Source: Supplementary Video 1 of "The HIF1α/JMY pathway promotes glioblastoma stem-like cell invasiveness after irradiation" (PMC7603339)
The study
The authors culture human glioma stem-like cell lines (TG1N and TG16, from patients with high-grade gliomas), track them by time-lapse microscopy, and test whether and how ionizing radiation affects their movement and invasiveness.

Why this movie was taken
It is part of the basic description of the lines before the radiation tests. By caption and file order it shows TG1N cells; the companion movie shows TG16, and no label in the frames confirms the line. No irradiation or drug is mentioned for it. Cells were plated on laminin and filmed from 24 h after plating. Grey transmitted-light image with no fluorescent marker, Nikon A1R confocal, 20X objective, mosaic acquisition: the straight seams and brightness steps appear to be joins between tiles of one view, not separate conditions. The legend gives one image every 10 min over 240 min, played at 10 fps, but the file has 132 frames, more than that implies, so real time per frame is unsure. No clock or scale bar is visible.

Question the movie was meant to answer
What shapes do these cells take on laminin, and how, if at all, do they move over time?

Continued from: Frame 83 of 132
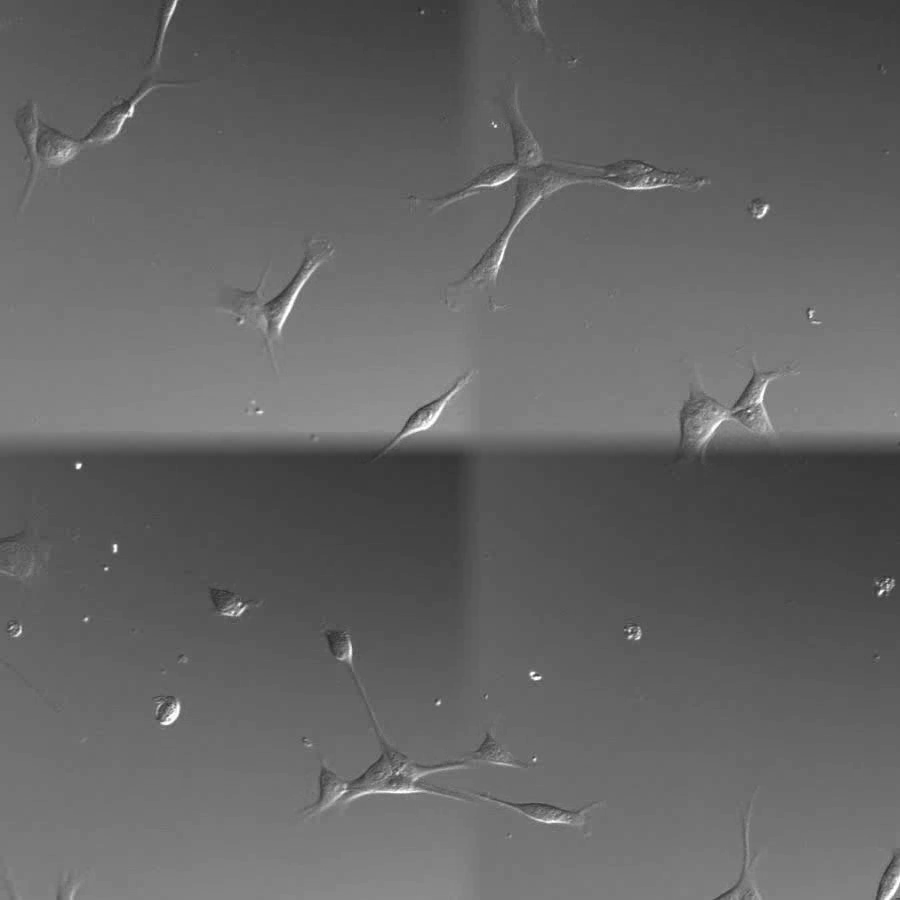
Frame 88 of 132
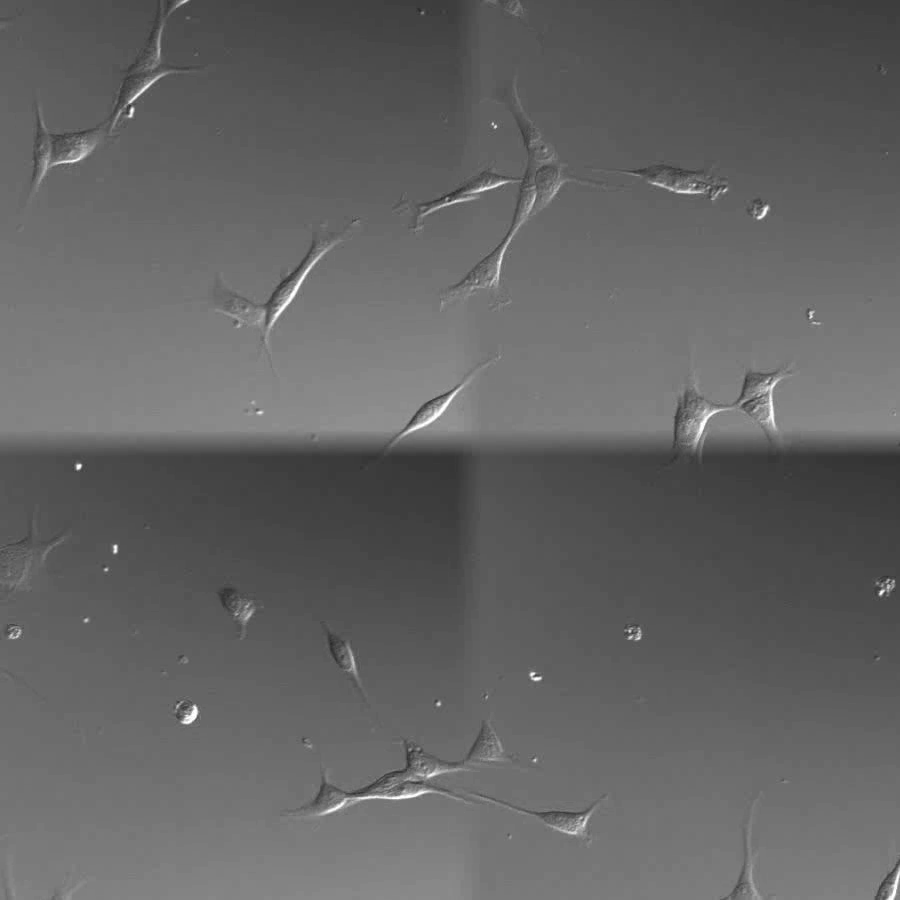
The cells break two links, and the contrast shows that release need not produce a compact cell. The tethered cell's bridge thins at frame 86 and parts by 87, yet the cell lengthens into a spindle. Its soma shifts back toward the chain and keeps a tapered tail, so the earlier pattern of recoil then rounding is not general. Probably the tail stayed gripped to laminin after the cell-cell link failed, so myosin II pulled the soma toward that anchor. Its former partner keeps a pointed stub with a knobbly tip, perhaps blebbing or leftover membrane.

In the large cluster, the outermost cell pulls away at frame 88. The thick arm is reduced to fine threads and the cell shortens around a ruffled front, while the central cell gathers its share of the arm and aligns across it.

The lone spindle holds its new direction, with a longer leading process. The V-shaped cell forks its far end, and in the upper-left chain one soma advances as its follower stretches after it.

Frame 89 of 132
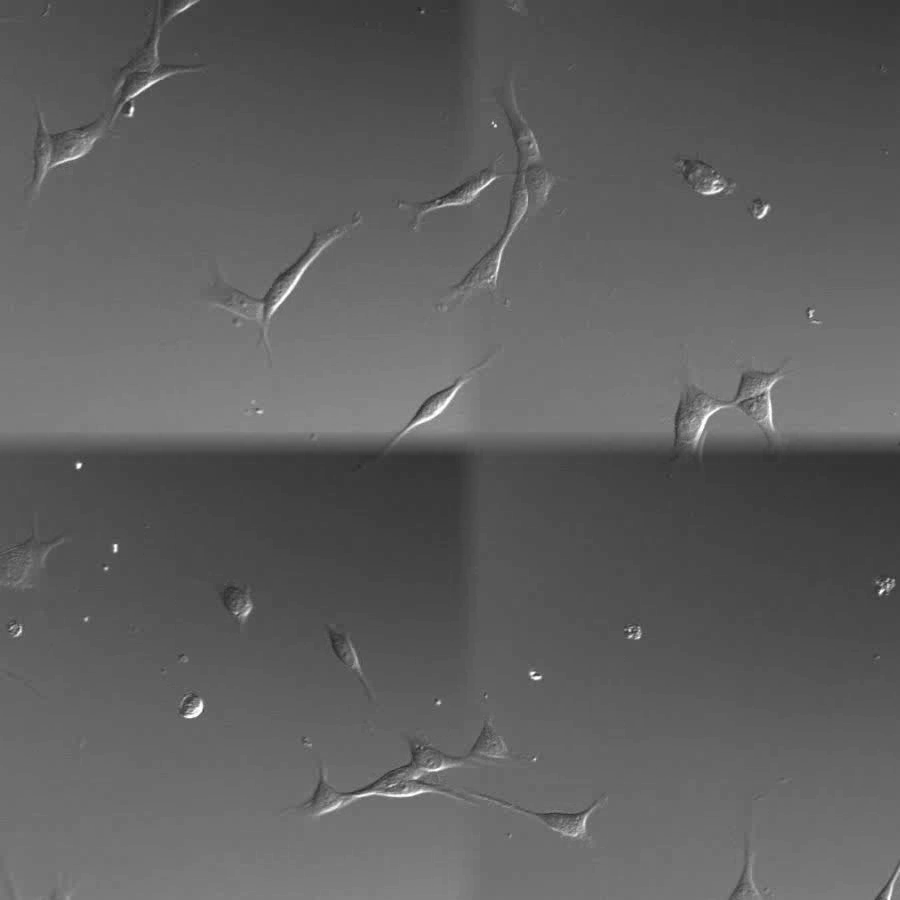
The outermost cell of the large cluster completes its release, and within this single frame step its rear collapses. The last tapered tail and trailing threads disappear, and the soma contracts toward its former front into a compact oval, with only small ruffled projections left. The front itself hardly advances, so this is recoil more than crawling, probably myosin II tension shortening the cell once its last rear adhesions let go. The central cell withdraws its remaining threads from the same side and looks flatter.

On the opposite side of the cluster, another cell shifts its soma outward along its forked process, thinning its link to a thread and putting out a small protrusion near it. It may detach next, though the link still holds. The lower member narrows its broad front to two blunt tips.

Below, the cell recently freed from the tether shortens its tail, which supports an anchored tail being reeled in. Its former partner's knobbly tip has smoothed out, so blebbing or transient ruffling now fits better than leftover membrane.

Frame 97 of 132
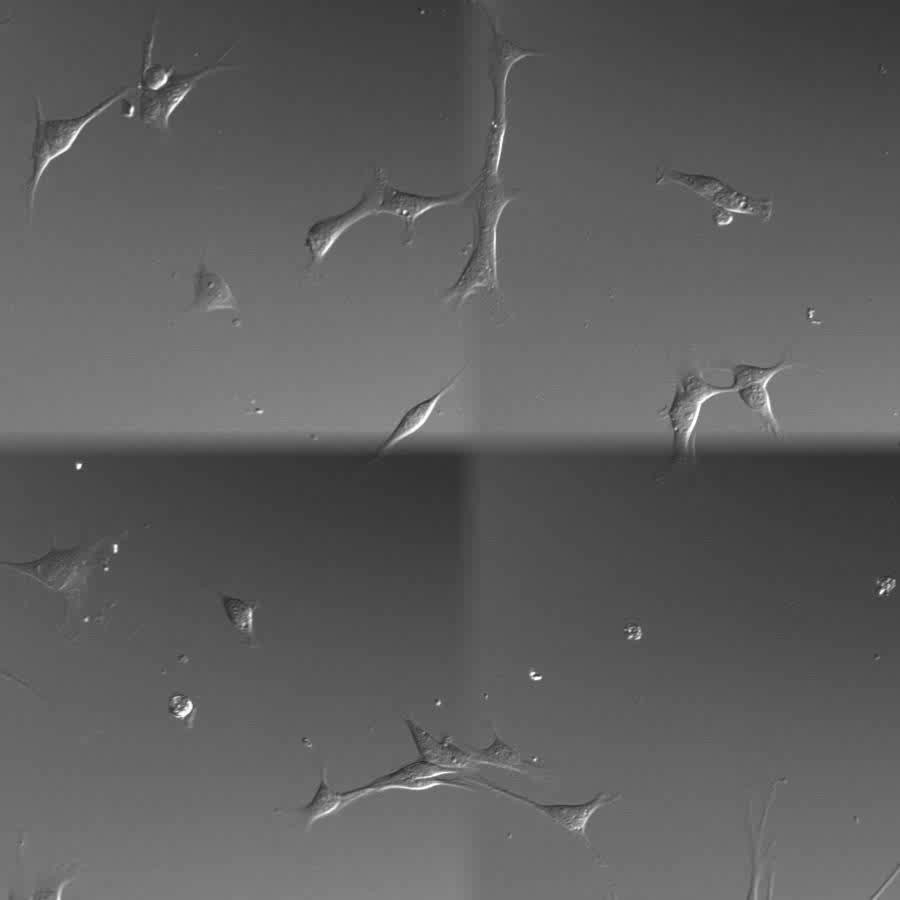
The cells swap partners over this interval: a new contact forms, and an old link then fails. The end-to-end pair now makes a V, and the forked tip of its longer arm, the former follower, meets the process of the cluster's outward-stretching cell; by frame 93 they look like one bridge. The arm's soma slides into that bridge, thinning its link to its flat partner, which is parted at frame 97. The partner recoils to a small triangle while the other rear bunches up, knobbly, probably pulled apart by myosin II as one committed to its new front.

I expected the cluster's cell to detach, but its soma returned and its link thickened. The spindle freed from the tether slides along its tail and rejoins the chain by about frame 96, so that tail acted as a leading process. The recoiled oval cell regrows spread tips at both ends and picks up a small round body it touches at frame 93. The lone spindle advances until about frame 93, then backs up again, consistent with unsettled polarity.

In the upper-left cluster a cell is a smooth sphere from about frame 94 to frame 97, probably in mitosis. The unattached round body blebs at frames 95–96 and is grainy by frame 97, so it is probably dying.

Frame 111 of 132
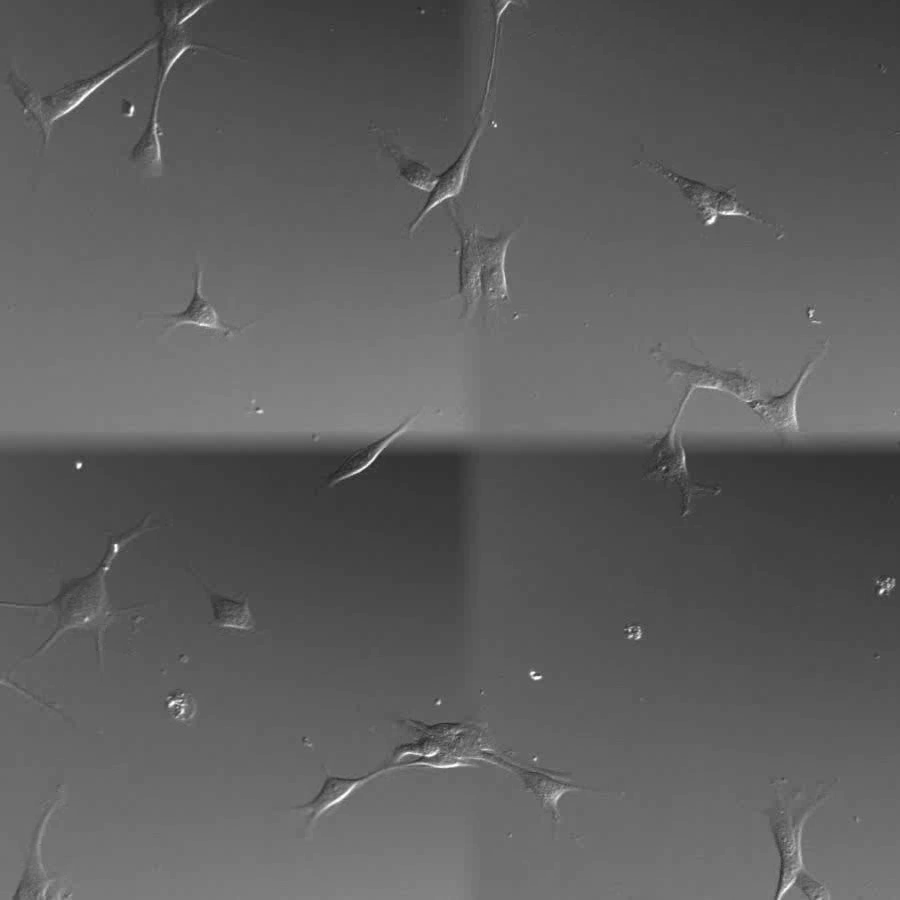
The cells divide as well as regroup. The sphere in the upper-left cluster is two lobes at frame 98, and one cell there later moves out behind a stretched process. In the right-hand group a cell drops its lower process, is a smooth sphere by frames 99–100, two bodies at frame 101, and re-spread by frames 102–103. Beside them a third cell walks off behind a branching front, stretching a tether. So cells can round and divide while pressed against neighbours and rejoin the group within a few frames.

The large cluster is splitting, and two of its cells leave together. By frame 104 its lower mass resolves into two flat bodies side by side, so the two blunt tips I gave to one lower cell may have belonged to both. They edge away and spread, and their last long thread disappears between frames 109 and 111 with little recoil, so it probably carried little tension. The neighbouring lateral cell swings into line with the upper arm as a long spindle, while the knobbly cell behind it bunches up, then sends out a beaded process the opposite way.

The lower chain compacts around its centre, and the broad flat cell at left becomes stellate. The lone spindle backs up until about frame 104, then stalls.

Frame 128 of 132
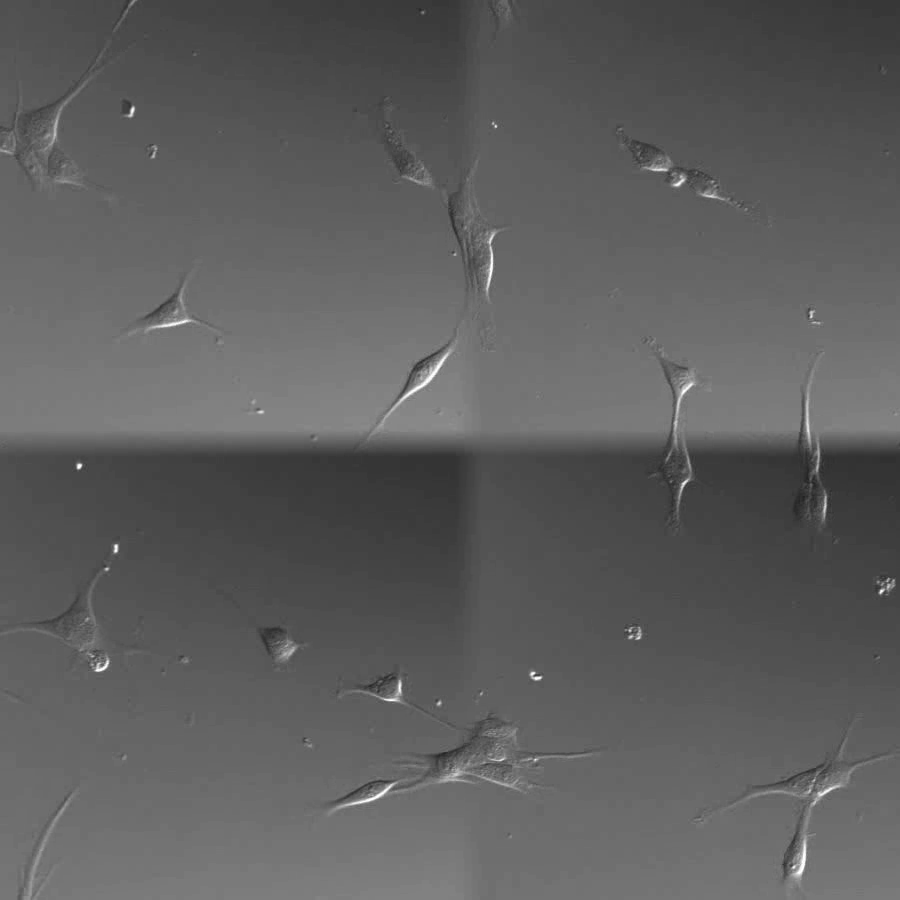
The cells are re-sorting into new pairs, so the departures I described at frame 111 were not final. The two flat cells lengthen and regain contact above by frame 114, and one slides its soma back up while both keep long tails. The spindle there runs up its own arm and leaves the field by about frame 122. The lone spindle turns round once more: after its stall it advances from about frame 114 along its other end and meets the pair's trailing end by frame 128, still without visible repulsion. In the upper-left cluster, the cell that had moved out snaps free by frame 118, is compact for a few frames, and has joined its left-hand neighbour by about frame 124.

On the right, a link gives way around frame 122, leaving two units that straighten by frame 124, probably because each shortens along its remaining anchors. Above them, the cell carrying the round body draws out into two bodies with that round body between them; no mitotic rounding preceded this here, so overlapping cells parting is likelier than division.

The lower chain compacts, yet one cell crawls out trailing a tether. The stellate cell sheds processes, and the unattached, grainy round body comes to rest against it, by drift or by being pulled in.

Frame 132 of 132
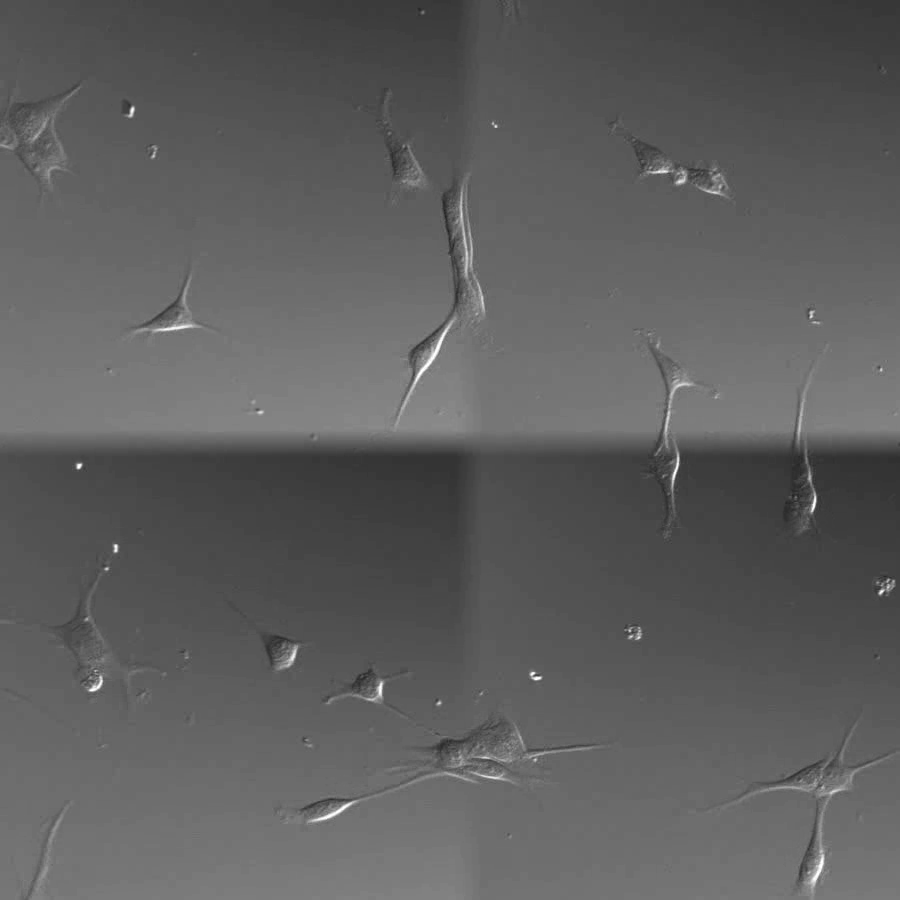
The cells finish as they began, crawling, releasing and re-pairing with no sign of settling. In the upper-left cluster, the long arm shortens sharply between frames 129 and 130, then more slowly, and its cell flattens into a polygon. This again fits fast recoil after a distal anchor fails, followed by active retraction.

The lone spindle advances onto the flat pair and draws in its tail, while the pair drops its side protrusion by frame 130 and narrows into parallel bodies in line with it. Contact therefore seems to align these cells, though shared tension could do the same. Their link to the cell above has parted. From the lower chain, a spindle crawls outward behind a spread tip, lengthening its tether, as a second stays tethered and turns compact.

Overall, untreated cells switch among spindle, multipolar and compact shapes as they move. Travel is individual and often reversed, with contacts made and broken; adhesion turnover and myosin II remain inferred, since neither is labelled.

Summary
Glioma stem-like cells, most likely TG1N, crawl on laminin by extending processes, moving the soma into one and stretching a tail that later shortens or snaps free. Integrin adhesion, actin-driven protrusion and myosin II contraction probably drive this cycle, but none is labelled.

Spindle and multipolar cells began moving by frame 7. Four cells rounded and then became two: an isolated spindle (frames 10–13), one at the upper margin (72–75), one in the upper-left cluster (94–98) and one in the right-hand group (98–101). Two more probably did so inside crowded units (22–24 and 23–26). Each clear case stayed rounded for about three or four frames, and the daughters re-spread within a few more. Mammalian mitosis usually takes tens of minutes, so this fits the stated 10 min per frame (about 22 h in total) better than 240 min for the whole file. Tails recoiled around frames 15–32, and pairs separated through frames 37–57. Cells rejoined by frame 65, then chains and clusters split again (frames 67–89). Partners were exchanged around frames 93–97, one cluster broke up by frame 111, and new pairs formed by frame 128. One unattached round body blebbed and probably died (95–97). At frame 132 cells were still moving, without settling into a stable arrangement.

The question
The movie answers the question clearly for shape and for whether cells move, but only partly for how. Cells are spindle, triangular, multipolar or compact, often with long thin processes (frames 1, 32, 74, 132), and one cell can pass through several shapes. They migrate mainly as individuals, in varied directions, with frequent reversals. The lone spindle turned at about frames 71, 77, 93 and, after a stall from frame 104, again near 114; its longest straight runs covered about three to four rounded-cell diameters. Contacts are transient (frames 55–65, 93–97). Absolute speed cannot be given without a scale bar and confirmed timing. The mechanism is inferred, the line is unconfirmed, and without another substrate the movie cannot show that laminin causes these behaviours. In other work, one line of glioblastoma-initiating cells on nanofibres moved singly and bipolar with laminin but collectively without it, while a second line stayed collective (PMC6787018).

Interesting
First, contact rarely repels these cells: they slide over partners and align (frames 6–9, 43–53, 128–132). This could mean weak contact inhibition of locomotion, which might aid invasion along other cells. In neural crest cells, the switch to N-cadherin is needed for that repulsion (PMC4552721). I am fairly sure of the behaviour, less of its cause. Scoring collisions against non-tumour neural progenitors, with N-cadherin or Eph receptors perturbed, would test it.

Second, trailing processes become leading ones (frames 28–43, 53–65, 77–83). Both ends may stay competent to lead, suiting searches in narrow spaces. The reversals are clear, the mechanism is a guess. Imaging Rac activity and centrosome position on laminin lines, then locally activating Rac at the tail, would test it.

Third, releasing a tail or link is often followed by a new front (frames 15–17, 50–53), but sometimes by prolonged rounding (frames 67–83) or movement toward the old anchor (frames 86–97). Tension and remaining adhesion may set the outcome. I am moderately sure. Laser-cutting tails with traction-force and paxillin imaging, with and without blebbistatin, would test it.

